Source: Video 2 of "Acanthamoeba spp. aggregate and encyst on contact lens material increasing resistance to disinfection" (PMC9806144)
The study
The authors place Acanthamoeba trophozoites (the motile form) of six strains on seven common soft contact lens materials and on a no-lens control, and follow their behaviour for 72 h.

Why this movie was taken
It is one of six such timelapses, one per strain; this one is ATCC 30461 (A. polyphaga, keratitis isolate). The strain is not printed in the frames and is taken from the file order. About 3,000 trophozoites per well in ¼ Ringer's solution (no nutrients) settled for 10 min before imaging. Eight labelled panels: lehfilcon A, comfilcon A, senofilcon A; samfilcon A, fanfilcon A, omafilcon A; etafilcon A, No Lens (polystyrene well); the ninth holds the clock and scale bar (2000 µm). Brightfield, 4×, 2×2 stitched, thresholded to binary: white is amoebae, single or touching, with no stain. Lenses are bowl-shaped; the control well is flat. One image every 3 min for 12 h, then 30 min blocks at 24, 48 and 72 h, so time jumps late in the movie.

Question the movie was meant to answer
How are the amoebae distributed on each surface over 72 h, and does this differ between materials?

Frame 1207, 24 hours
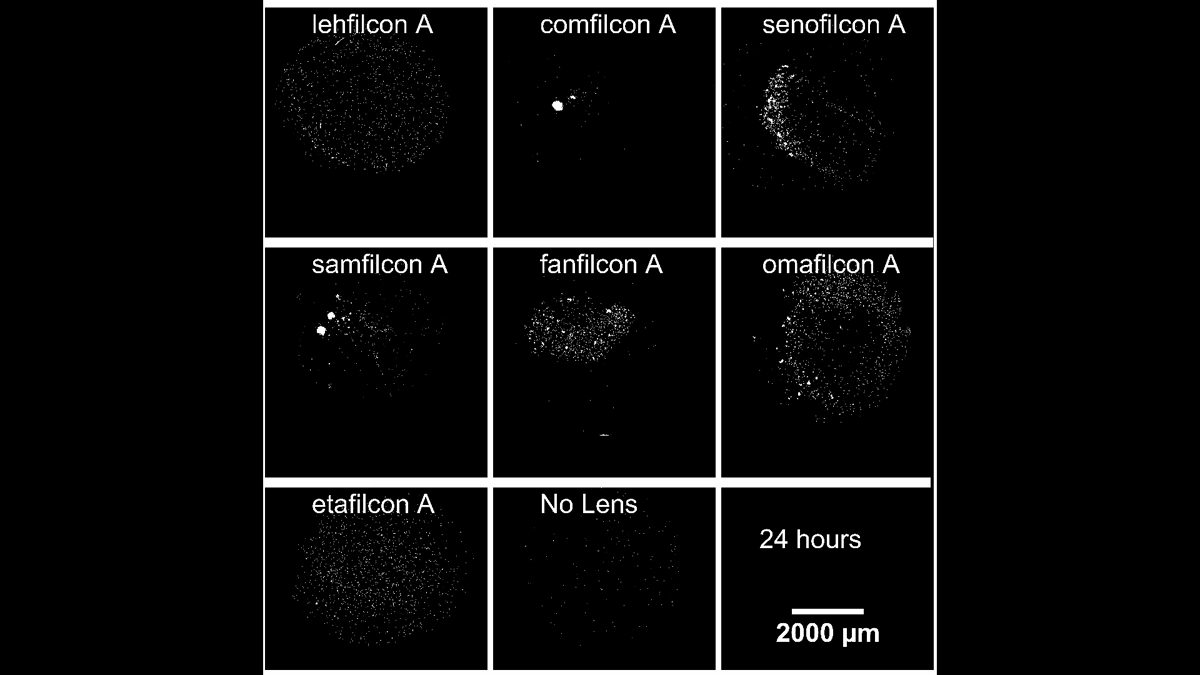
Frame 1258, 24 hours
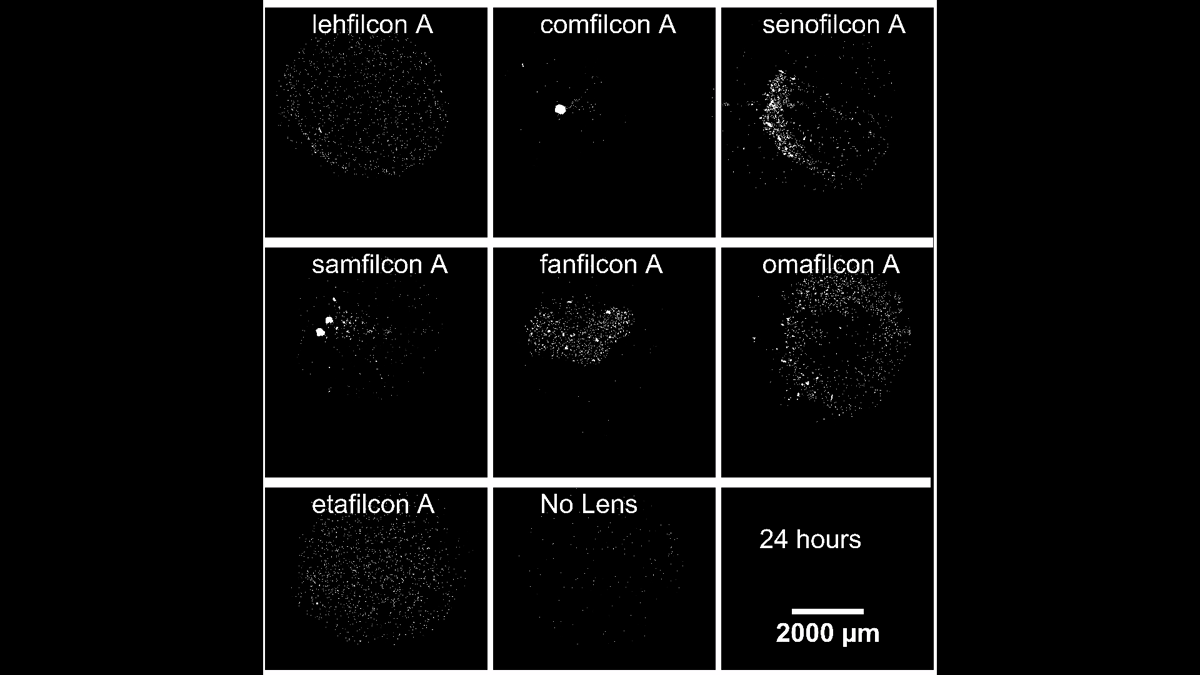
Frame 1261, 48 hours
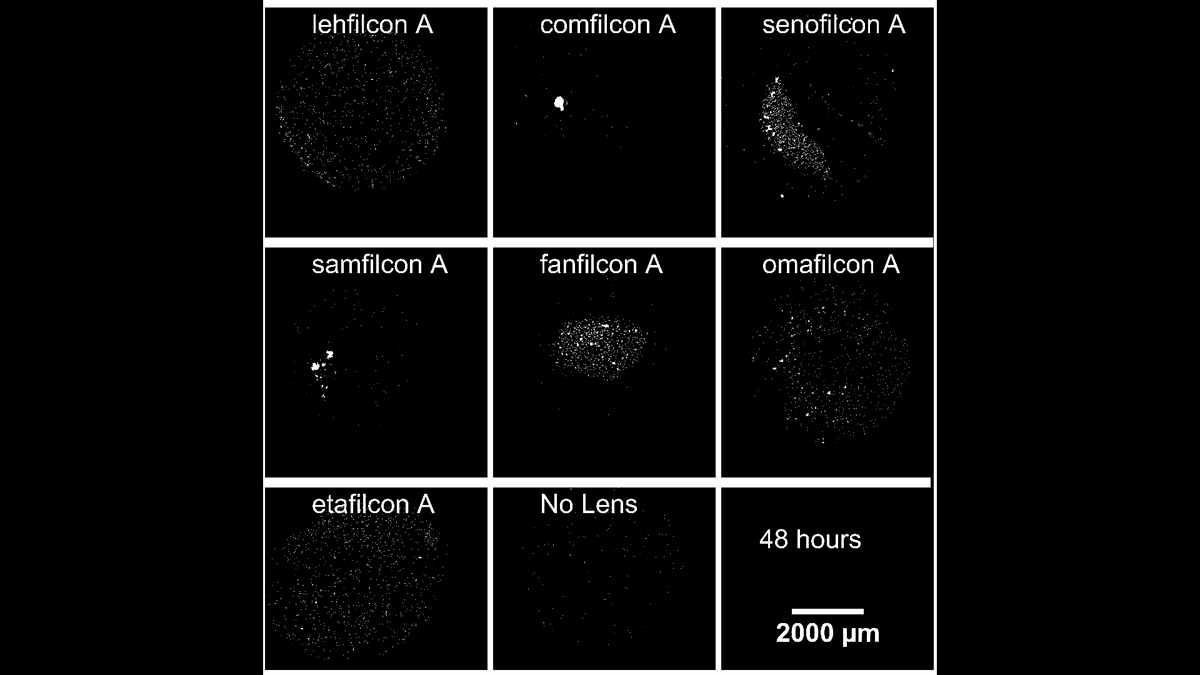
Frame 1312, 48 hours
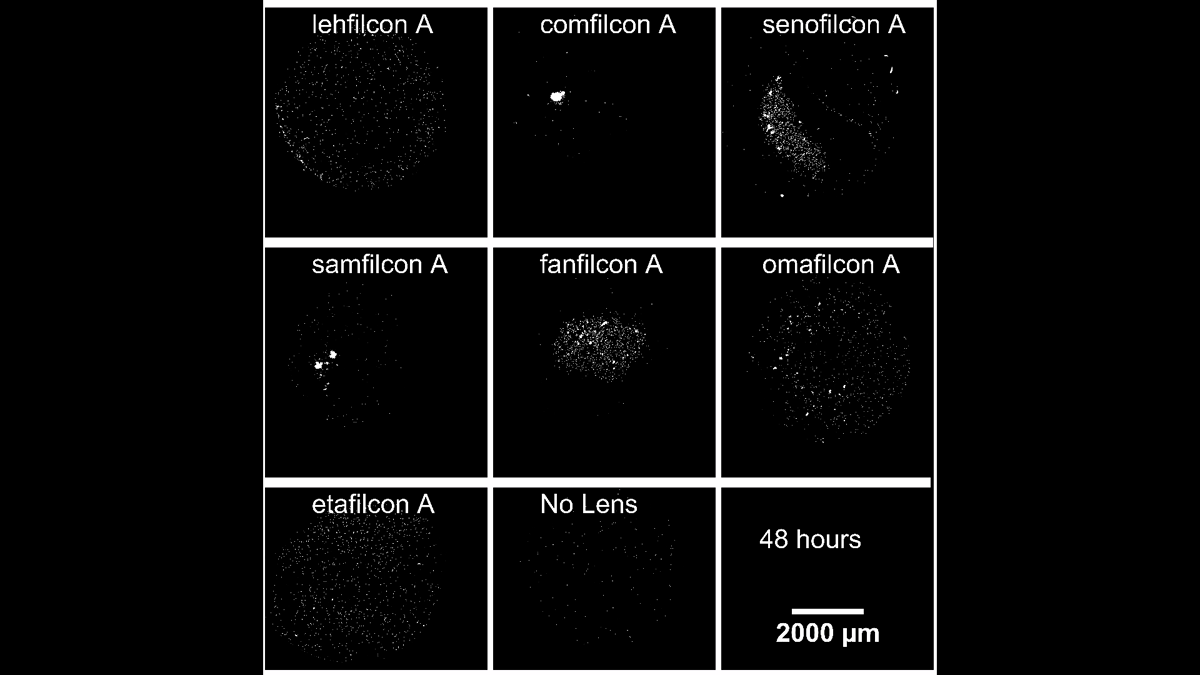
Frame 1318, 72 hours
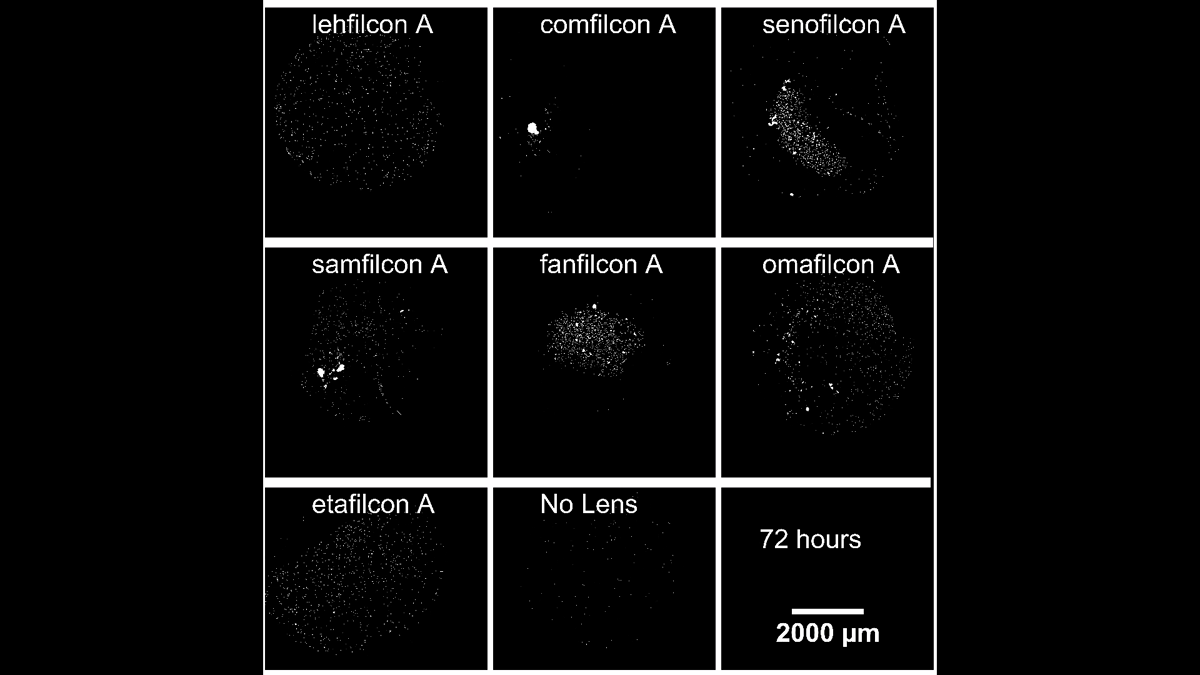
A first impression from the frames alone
An amoeba aggregate appears to turn in one sense (clockwise) at 24, 48 and 72 h. A bud at 24 h and a lobe at 48 and 72 h all travel clockwise around a body of roughly constant size; at 48 h the lobe covers about 270° in 30 min. Clockwise each time is unexpected for an unordered clump. It could be persistent collective rotation from coordinated crawling, streaming of edge cells, or a passive spin of a loosely attached mass. Starved Acanthamoeba are not generally described as forming rotating collectives. It is one aggregate sampled three times, so consistent handedness could be chance.

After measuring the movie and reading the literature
One starved amoeba clump spins for hours
One clump of starved Acanthamoeba on a contact lens, out of 60 clump tracks scored, turned bodily clockwise for hours and again at 48 and 72 h while its surroundings did not turn with it; what drives the turning was not tested.

What cannot be tested comes first. These are silhouettes of a single aggregate, with no beads, labelled cells or inhibitor, so the cause of the motion is open.

The first reader saw a lobe go clockwise round an amoeba clump in three samples. One sample is clear, one partial, one fails. At 48 h all ten steps are clockwise, 261° in 30 min; with the lobe masked, the rest of the outline turns by similar steps, so the outline turns as a whole. At 72 h nine of ten steps are clockwise, but the lobe first swings anticlockwise while the clump moves 11 px and three of six other panels shift by 1-4 px. At 24 h a small clump comes in radially and merges; no block-wide rotation is measurable.

Better evidence lies in the continuous 3-min record. At 5-6 h the angle grows in proportion to lag, 12° per 3 min, far above shuffled controls. Over the 0-12 h track, clockwise steps outnumber anticlockwise ones 127 to 39. Against this, the outline becomes nearly round after about 6.5 h, correlations fall, only two 30-image windows pass a strict coherence rule, and the sum of about four turns is approximate.

The lens or image did not turn: surroundings stay at zero angular shift at 5-6 h and 48 h, though the inner ring peaks at +9° at 72 h. Nor is rotation general. Among 60 tracks in five movies, one survives correction; three others reach p<0.05, about what chance gives, and all three are anticlockwise. A Video 1 omafilcon clump sums to two anticlockwise turns but loses coherence beyond 6 min. Handedness as a trait is unsupported.

Active crawling by rim or underside cells is my preferred cause (about 50%). Rim speeds of about 12 and 19 µm/min fall within published crawling speeds; the lobe tip, about 40 µm/min, does not unless carried. A loosely attached body spun by stage-driven or convective flow (about 30%) is not excluded, because adherent amoebae do not trace flow.

The source paper shows this clump as stills (Figure 2D) and, in the passages and Figures 1, 2, 3 and 6 examined, says nothing of rotation; Figures 4 and 5, other strains, remain unopened. Rotation is known in Dictyostelium mounds and epithelial discs; my searches found none for Acanthamoeba. What is new is one recorded case. Beads and labelled cells at 10-20x, with and without actin inhibition, over many aggregates, would decide it.

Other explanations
1. Passive spin of a loosely attached body by stage-driven swirl or convection, about 30%. For: each well is visited every 3 min by a motorised stage, bowl-shaped lens, nearly round body, the 11 px move at 72 h. Against: surroundings do not circulate and other aggregates do not turn persistently. Not excluded: adherent amoebae do not trace flow, and each lens may hold its aggregate differently. Needs beads; cannot be run.
2. Lopsided pushing by amoebae joining or leaving on one side, about 12%. For: a trail lies to the east/south-east. Against: same sense over hours and at 48 and 72 h.
3. Moving outer cells over a still core, about 6%. At 48 h a lone lobe sliding round a fixed outline is rejected, but silhouettes cannot exclude a rotating shell.
4. Lens, image-registration or threshold artefact, about 2%. Against: surroundings static in angle at 5-6 h and 48 h; panel shifts are 0 px from 1327 on.
5. Consistent clockwise handedness as a trait: not supported; other episodes go both ways.

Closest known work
Nearest, PMC9623536 (opened at passages): cells in Dictyostelium mounds rotate about the centre for about 4-6 h at about 15 µm/min. Same: amoebae in an aggregate, hours, similar speed. Differs: social amoeba with cAMP development and resolved cells.
PMC9943890 (opened at passages): T84 epithelial clusters rotate like discs, one sense kept, cw and ccw equally likely, lost above about 60 µm diameter. Differs: epithelial, and this body is about 250-350 µm.
PMC8398851 (opened at passages): single Acanthamoeba speeds; moves forward, not in circles; no aggregate rotation found.
PMC12626805 (opened by keyword): nothing on aggregates beyond a reference.
PMC9806144 (source, opened): same aggregate, rotation not described in what was read.
Left as new: a record of whole-silhouette rotation in one Acanthamoeba aggregate.
Seen in searches only, not opened: PMC9097593, PMC6079502, PMC9965617.

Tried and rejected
Lens or image rotation: rejected at 5-6 h and 48 h. Lobe crawling round a fixed outline at 48 h: rejected. 24 h as an independent example: rejected.
General rotation or handedness: rejected. Of 60 tracks of at least 20 images (some are pieces of one aggregate), 4 have p<0.05 uncorrected where about 3 are expected by chance; only the comfilcon aggregate survives correction, and the other 3 have anticlockwise net turns. Video 1 omafilcon (frames 346-511) sums to +750°, about two turns, and looks like turning in the montage, but p=0.0185 uncorrected and its lag curve breaks down (15, 30, 27, 15°), so it is a lead, not a repeat. Other sizeable but non-significant sums: -474, -306, +294, -255°.
Strict coherence: 11 of 138 windows pass, 2 of them this aggregate.
Failed runs: checks, replaced by 21-23.

